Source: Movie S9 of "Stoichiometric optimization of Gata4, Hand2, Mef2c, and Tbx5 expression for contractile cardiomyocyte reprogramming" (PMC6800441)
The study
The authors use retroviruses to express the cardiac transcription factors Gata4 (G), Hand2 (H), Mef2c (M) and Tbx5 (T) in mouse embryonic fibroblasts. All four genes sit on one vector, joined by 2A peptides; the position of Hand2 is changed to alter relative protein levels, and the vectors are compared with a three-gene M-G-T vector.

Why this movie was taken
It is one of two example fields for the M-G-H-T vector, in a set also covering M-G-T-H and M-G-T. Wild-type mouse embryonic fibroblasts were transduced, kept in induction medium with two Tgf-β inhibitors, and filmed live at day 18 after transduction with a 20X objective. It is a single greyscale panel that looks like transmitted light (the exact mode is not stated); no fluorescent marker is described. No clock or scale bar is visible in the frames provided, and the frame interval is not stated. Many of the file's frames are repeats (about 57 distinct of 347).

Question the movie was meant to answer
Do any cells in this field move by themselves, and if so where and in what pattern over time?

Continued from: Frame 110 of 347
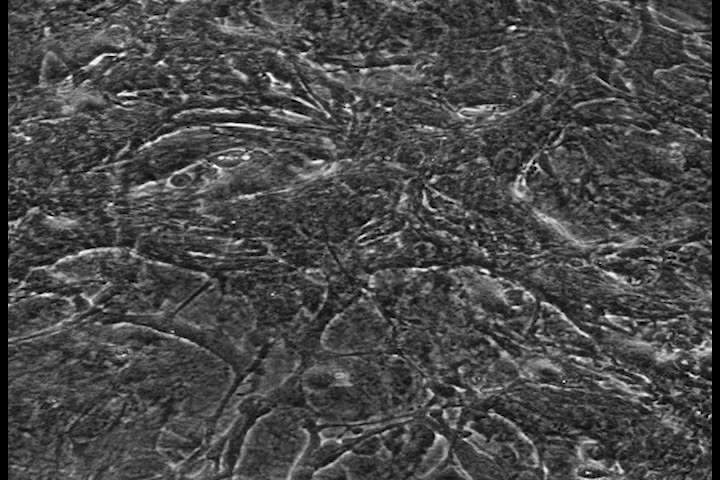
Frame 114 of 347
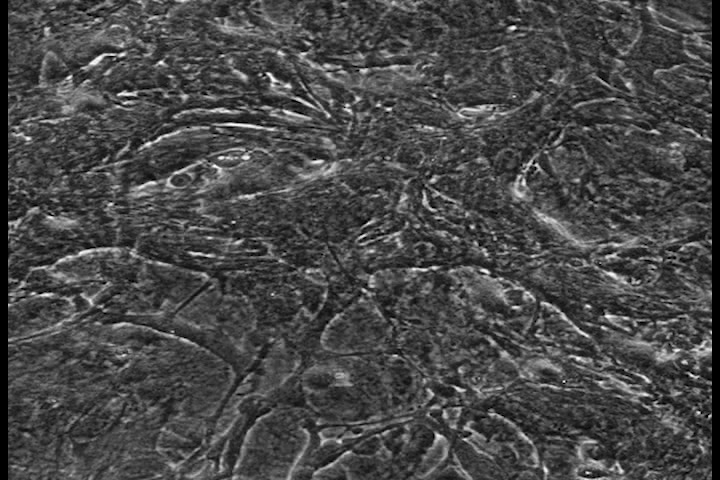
The cells are shown at one instant over this interval, because the file repeats the same moment. The spindle-shaped cell keeps its rimmed round body, granule row and outstretched tapered end in place, and the arched borders and the small peaked cell stay in register.

The patch between the convergence and the hooked border also looks the same, which a repeat makes inevitable. No new evidence bears on rhythm. The strip beneath the hook, the knot of thin processes, the arched border at the cleft and the bundle tips remain the places where movement with return has been seen.

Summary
Gata4, Hand2, Mef2c and Tbx5 are meant to push fibroblasts toward a cardiac programme, helped by Tgf-β inhibitors. A beating cell must couple depolarisation and calcium release to sarcomere shortening, then pump calcium back and relax; its attached neighbours are tugged along.

The day-18 layer combines curved bundles of elongated cells, converging on one point, with broad flat cells below. The file holds only 13 distinct moments, each repeated for about six to ten frames, and frames 116–347 replay them twice. Stillness inside a repeat (for example 1–9, 82–89 or 101–109) carries no information. Between true moments the architecture persists, but several places make very small local movements that reverse, a few percent of the width of the spindle cell's round body, while the flat cells far from the bundles stay still. Overall sharpness barely changes and the field does not drift, so focus or stage movement does not explain them.

The clearest is in the strip between the hooked and arched borders: it shortens by about 2% into frame 20 and recoils by frame 29, with a weaker shortening into 101. The knot of thin processes among the lower flat cells is pulled along one diagonal at frames 29, 46, 82 and 110. The arched border at the cleft moves inward at 37 and 91. The patch between convergence and hook jumps at 82 and returns at 91. The upper bundle draws together at 101, and its tips spring back at 110.

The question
Yes, probably: some places in this field move by themselves, weakly and locally. They lie in a band from the upper arched bundle through the convergence to the strip beneath the hook and the streaked cells beyond, plus the knot of processes below. Opposed movement within the strip, followed by recoil, and repeated one-directional pulls at the knot, fit contraction and relaxation better than crawling. The sites do not move in step, and no steady rhythm can be claimed from 13 moments with no known interval. The companion field for the same vector (Movie S10) shows brief pulls of similar size that return to rest, with still cells around them. No sarcomeres or calcium are visible, and the movements are so small that processing of the video before it was saved could contribute, so which cells are reprogrammed remains unknown. The spindle-shaped cell's round body and granules hardly move.

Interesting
First, the strip beneath the hook shortens from both ends and recoils. One weakly contracting cell is the likeliest source; a short non-muscle contraction is the alternative. Film raw frames at a known rate with a calcium indicator, and test whether blocking myosin with blebbistatin stops the movement while calcium cycling continues.

Second, neighbouring sites pull at different moments. They may be separate contractile cells without electrical coupling, as expected if reprogramming is patchy; a slow wave or sparse sampling could look similar. Map calcium across the field, stain connexin 43 and α-actinin, and compare the delays between sites.

Third, at frame 110 the outer end of the spindle-shaped cell slides outward while its rimmed round body and granules stay put. It may be a passenger stretched by a neighbour. The round body and granules could be a nucleus or vacuole with lipid droplets or lysosomes; their identity is uncertain. Stain DNA, lipid and lysosomes together with α-actinin and viral transgene detection, and laser-cut the attachment at that end to see who is pulling.

